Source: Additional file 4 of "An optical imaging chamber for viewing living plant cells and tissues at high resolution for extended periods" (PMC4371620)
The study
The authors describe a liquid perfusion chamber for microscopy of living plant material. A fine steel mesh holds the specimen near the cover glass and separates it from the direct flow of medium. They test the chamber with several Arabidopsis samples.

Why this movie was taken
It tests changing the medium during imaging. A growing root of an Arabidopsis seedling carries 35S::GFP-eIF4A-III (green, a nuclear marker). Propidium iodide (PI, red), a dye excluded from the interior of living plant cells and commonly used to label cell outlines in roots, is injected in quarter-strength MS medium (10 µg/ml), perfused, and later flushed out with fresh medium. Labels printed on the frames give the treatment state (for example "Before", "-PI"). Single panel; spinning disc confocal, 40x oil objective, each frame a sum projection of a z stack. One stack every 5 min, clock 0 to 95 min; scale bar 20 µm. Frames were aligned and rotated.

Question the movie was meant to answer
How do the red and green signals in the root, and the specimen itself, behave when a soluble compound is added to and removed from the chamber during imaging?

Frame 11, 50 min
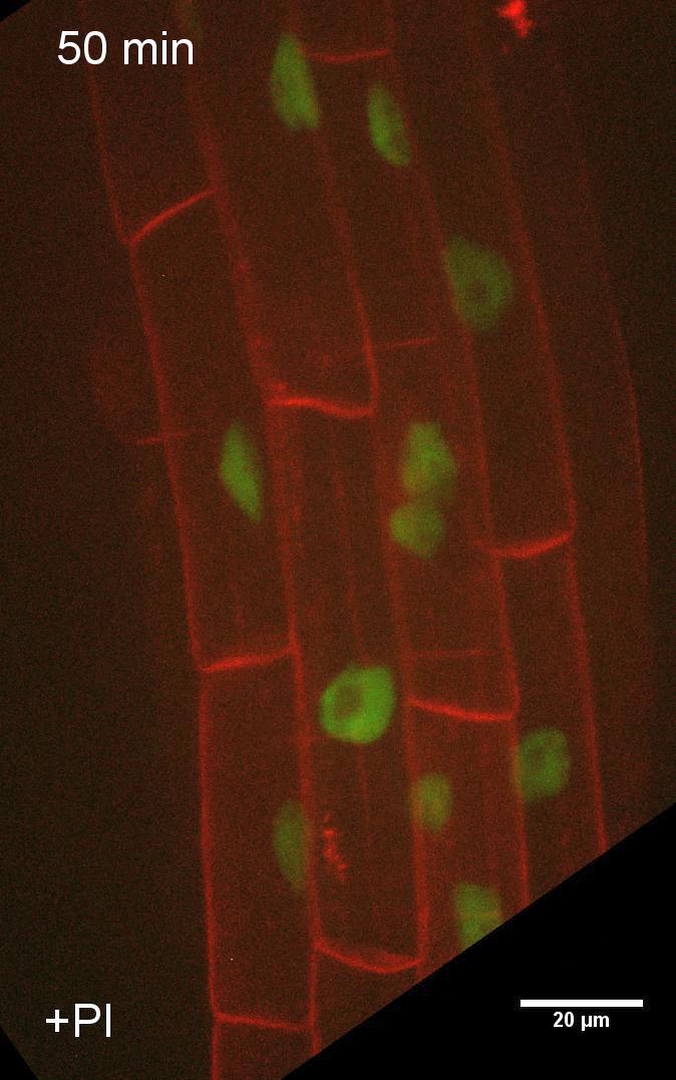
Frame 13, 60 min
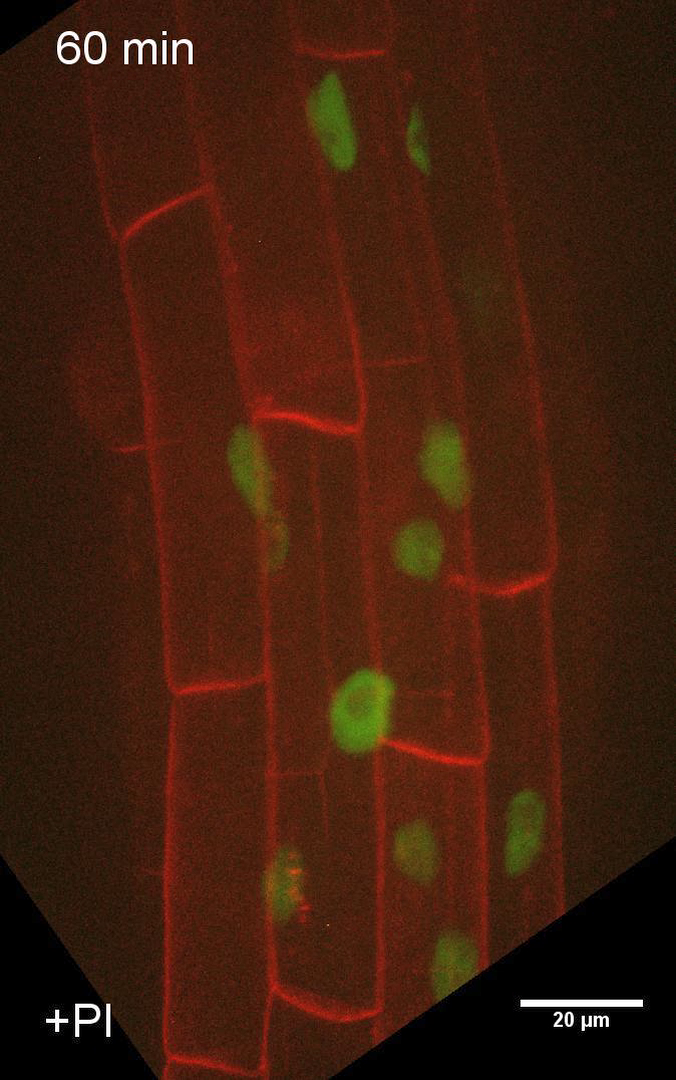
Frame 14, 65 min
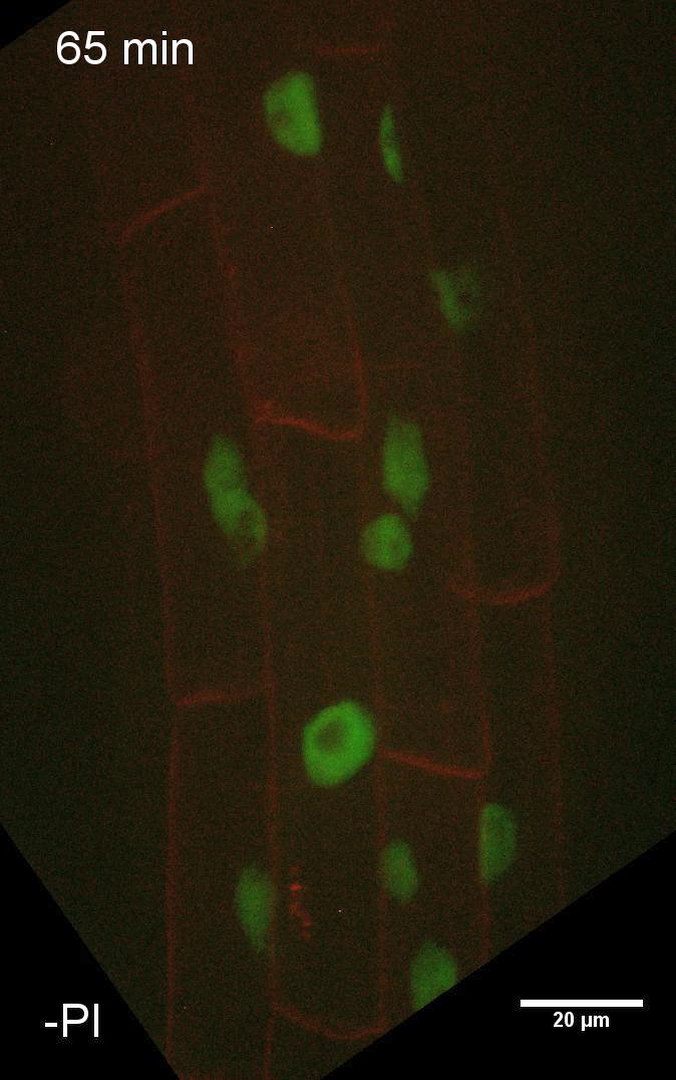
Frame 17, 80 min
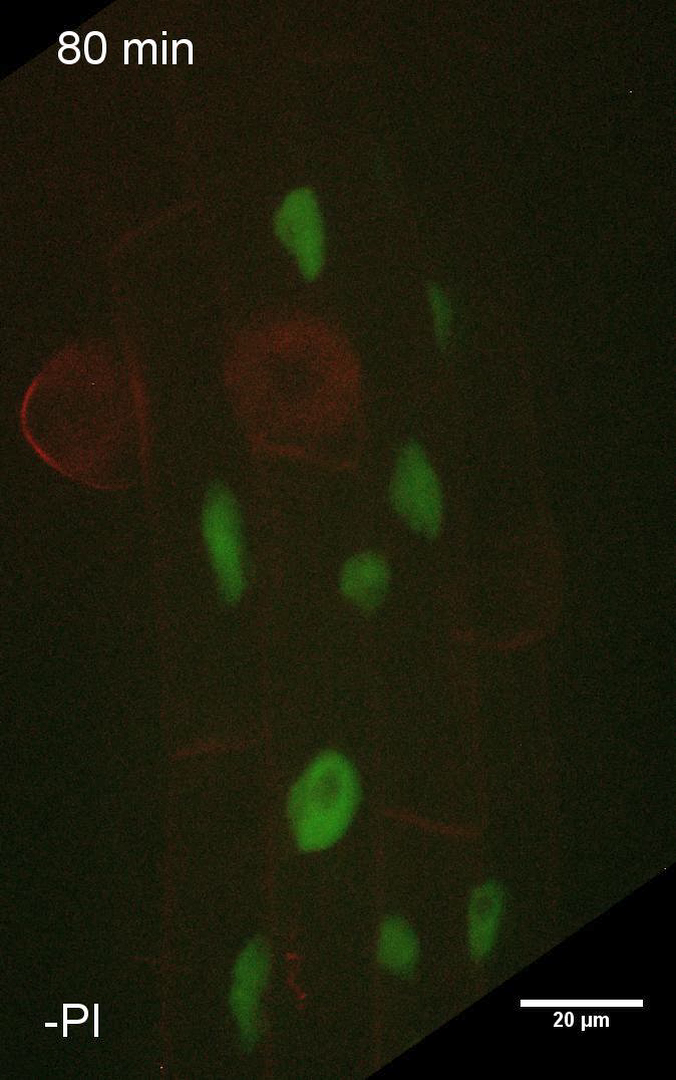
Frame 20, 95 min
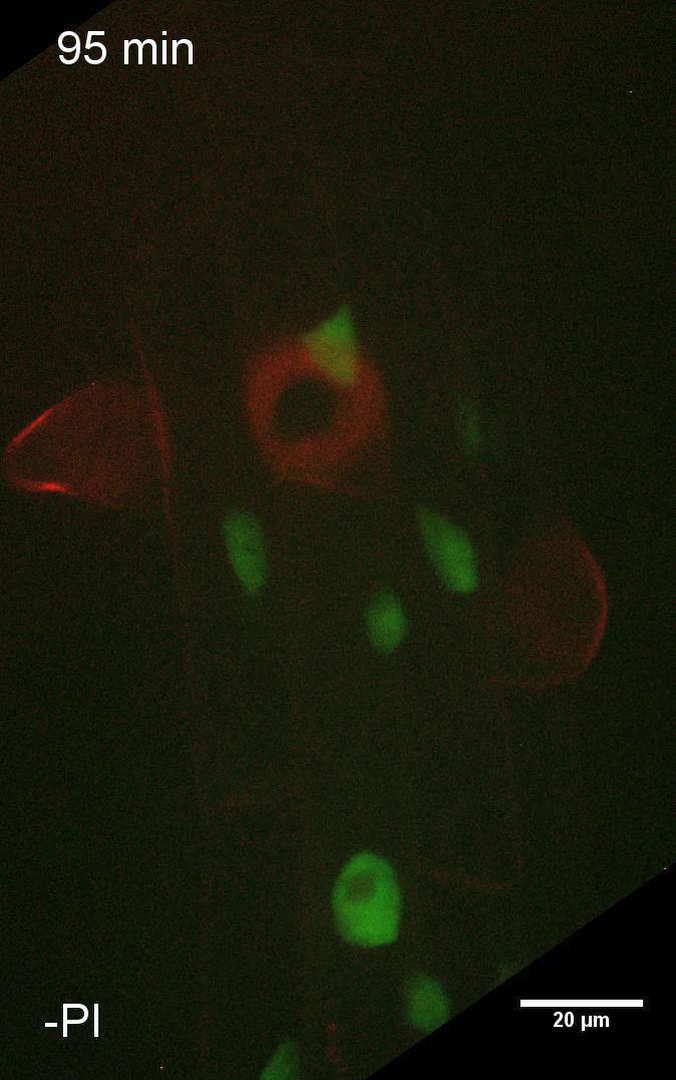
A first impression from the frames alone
Growing hair walls stay bright and gain PI signal in dye-free medium while other walls fade. Seen: from 80 to 95 min ordinary walls fade towards background, yet the flank dome rim, the ring and the third bulge become the brightest PI structures. Known: PI binds acidic pectin, and wall secreted after the flush should begin undyed and dilute old label. Expansion alone therefore predicts dimming, the opposite of what appears. Inference: edge-on geometry in a summed stack or a depth change is the leading explanation. Alternatives are residual dye moving from mature walls to newer, more acidic pectin, or tighter PI binding in hair walls. All three sites behave this way although they face different directions, so a purely geometric account has to explain both the side-on rims and the end-on ring.

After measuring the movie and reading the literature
Young root hairs brighten after dye is removed
After a red wall dye was flushed from one living root, ordinary walls faded while all three young root hairs in view gained red signal, but a slow change of focus and natural hair fluorescence could not be fully excluded as causes.

The deciding tests could not be run: no single optical planes, no hair in view before dye, and only one washout. What follows concerns three young root hairs on one root.

Root hairs start as bulges on epidermal cells, then grow from a narrow tip. The first reader saw them become the brightest red structures after propidium iodide was flushed out, while other walls faded, and thought geometry the likeliest cause.

All three hairs do gain red signal. The flank hair's total rises from 244 to 548 thousand units between 70 and 90 min, and this holds for nine choices of region and background. The end-on ring rises almost sixfold by 95 min. The third bulge fades first and its rim gains only in the last two frames. Both ordinary cross walls tracked throughout lose most of their signal. The hairs did not 'stay bright': in full dye the flank bulge was a haze, and its sudden appearance at 70 min is a refocus. Allowing for growth, its signal per projected area rises only about 1.3-fold.

In one hair of three, the flank hair, the gain is uneven. Its shoulders rise about 2.5-fold to 90 min while the apex stays roughly level, then falls slightly. The third bulge has no such gap. The ring's dark centre is ambiguous, because a uniformly labelled hair seen end-on also has a darker centre. The wall at the flank hair's base brightens too.

Geometry alone fits the flank hair poorly: a uniformly labelled dome narrowing to a cone should dim at its edge and have an apex as bright as its flanks. Slow depth drift is the stronger rival. The flank cell beside the hair fades to background while the hair doubles, which argues against refocus, but dye loss contributes to that fading. Intrinsic hair fluorescence is not excluded; the green/red ratio merely resembles that of other walls.

The account I favour, at even odds, is that growing hair wall gains binding sites and collects leftover dye. The authors acknowledge residual dye, and hairs carry low-esterified pectin. The medium is near its pre-dye level, so the source must be dilute. Source, binding site and transfer between walls are untested.

The paper's passages on this experiment do not mention hairs, and Fig. 6c matches the 65 min frame, before the effect. PI as a wall reporter in tip growth is known from pollen tubes. A 2011 study whose title names root hairs could not be opened. What remains as new is the gain after washout.

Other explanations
1. Focus or depth drift as the main cause, about 0.25. For: the refocus at frame 15; the third bulge moves from haze to sharp rim late, as the flank dome did at 15; a hair growing toward the lens adds slices to the ring. The flank cell's outer part beside the dome falls from 7.6 above medium to 0 over frames 15-19 while the dome doubles. This argues against refocus onto that flank, but dye loss also contributes, so it is not a clean depth control.

2. Edge-on geometry alone, about 0.1. A uniformly labelled shell predicts a rim dimming from 6.98 to about 4 as dome becomes cone, with apex equal to flanks; the flank hair does the opposite. But the same model also predicts a darker centre for an end-on hair (0.88 against 2.3), so the ring's dark centre is not independent evidence for an apical gap. Observed centre/peak is lower still (about 0.1), which a tip outside the stack could produce.

3. Intrinsic hair fluorescence or bleed-through, about 0.15. Flank rim green/red is about 0.07-0.10, post-flush walls roughly 0.04-0.1 and noisy, walls in full dye about 0.03. The likeness fits PI, but is too noisy to exclude it.

4. Tighter binding of old label: can slow loss, cannot make a rise.

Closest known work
Nearest opened: PMC5371762 (passages read). PI is used as a readout of secretion at lily pollen tube tips and is said to compete with calcium for acidic pectin. Same: PI reports wall in tip growth. Differs: dye present throughout, pollen. Left as new: signal rising in young root hairs after washout while mature walls fade.
Rounds et al. 2011, 'Propidium iodide competes with Ca2+ to label pectin in pollen tubes and Arabidopsis root hairs': closest by title, seen only in that reference list, not opened; the id I tried was unavailable. It may already explain strong hair labelling.
PMC4192329 (passages read): antibody LM19 to low-esterified pectin labels living Arabidopsis hairs, JIM7 does not; no kinetics.
PMC9363702 (passages read): hair wall thin at apex, thicker in shank.
PMC6347293 (passages read): general tip growth, no washout. PMC4195547 and PMC11615431: nothing relevant in the passages.

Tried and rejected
Rim peaks compared across the flush: rejected, focus changes at frames 14-15. Ring in frames 11-14: contaminated by stained walls. W2 cross wall: tracking failed in frames 12-14. First wall script gave no output. Strong apical darkening: withdrawn after centre jitter. Ring's dark centre as independent support for an apical gap: withdrawn, since uniform label also gives a darker centre. Display or camera change: brightest green nucleus stays at 90-107 in frames 14-20, though this does not test the red channel.

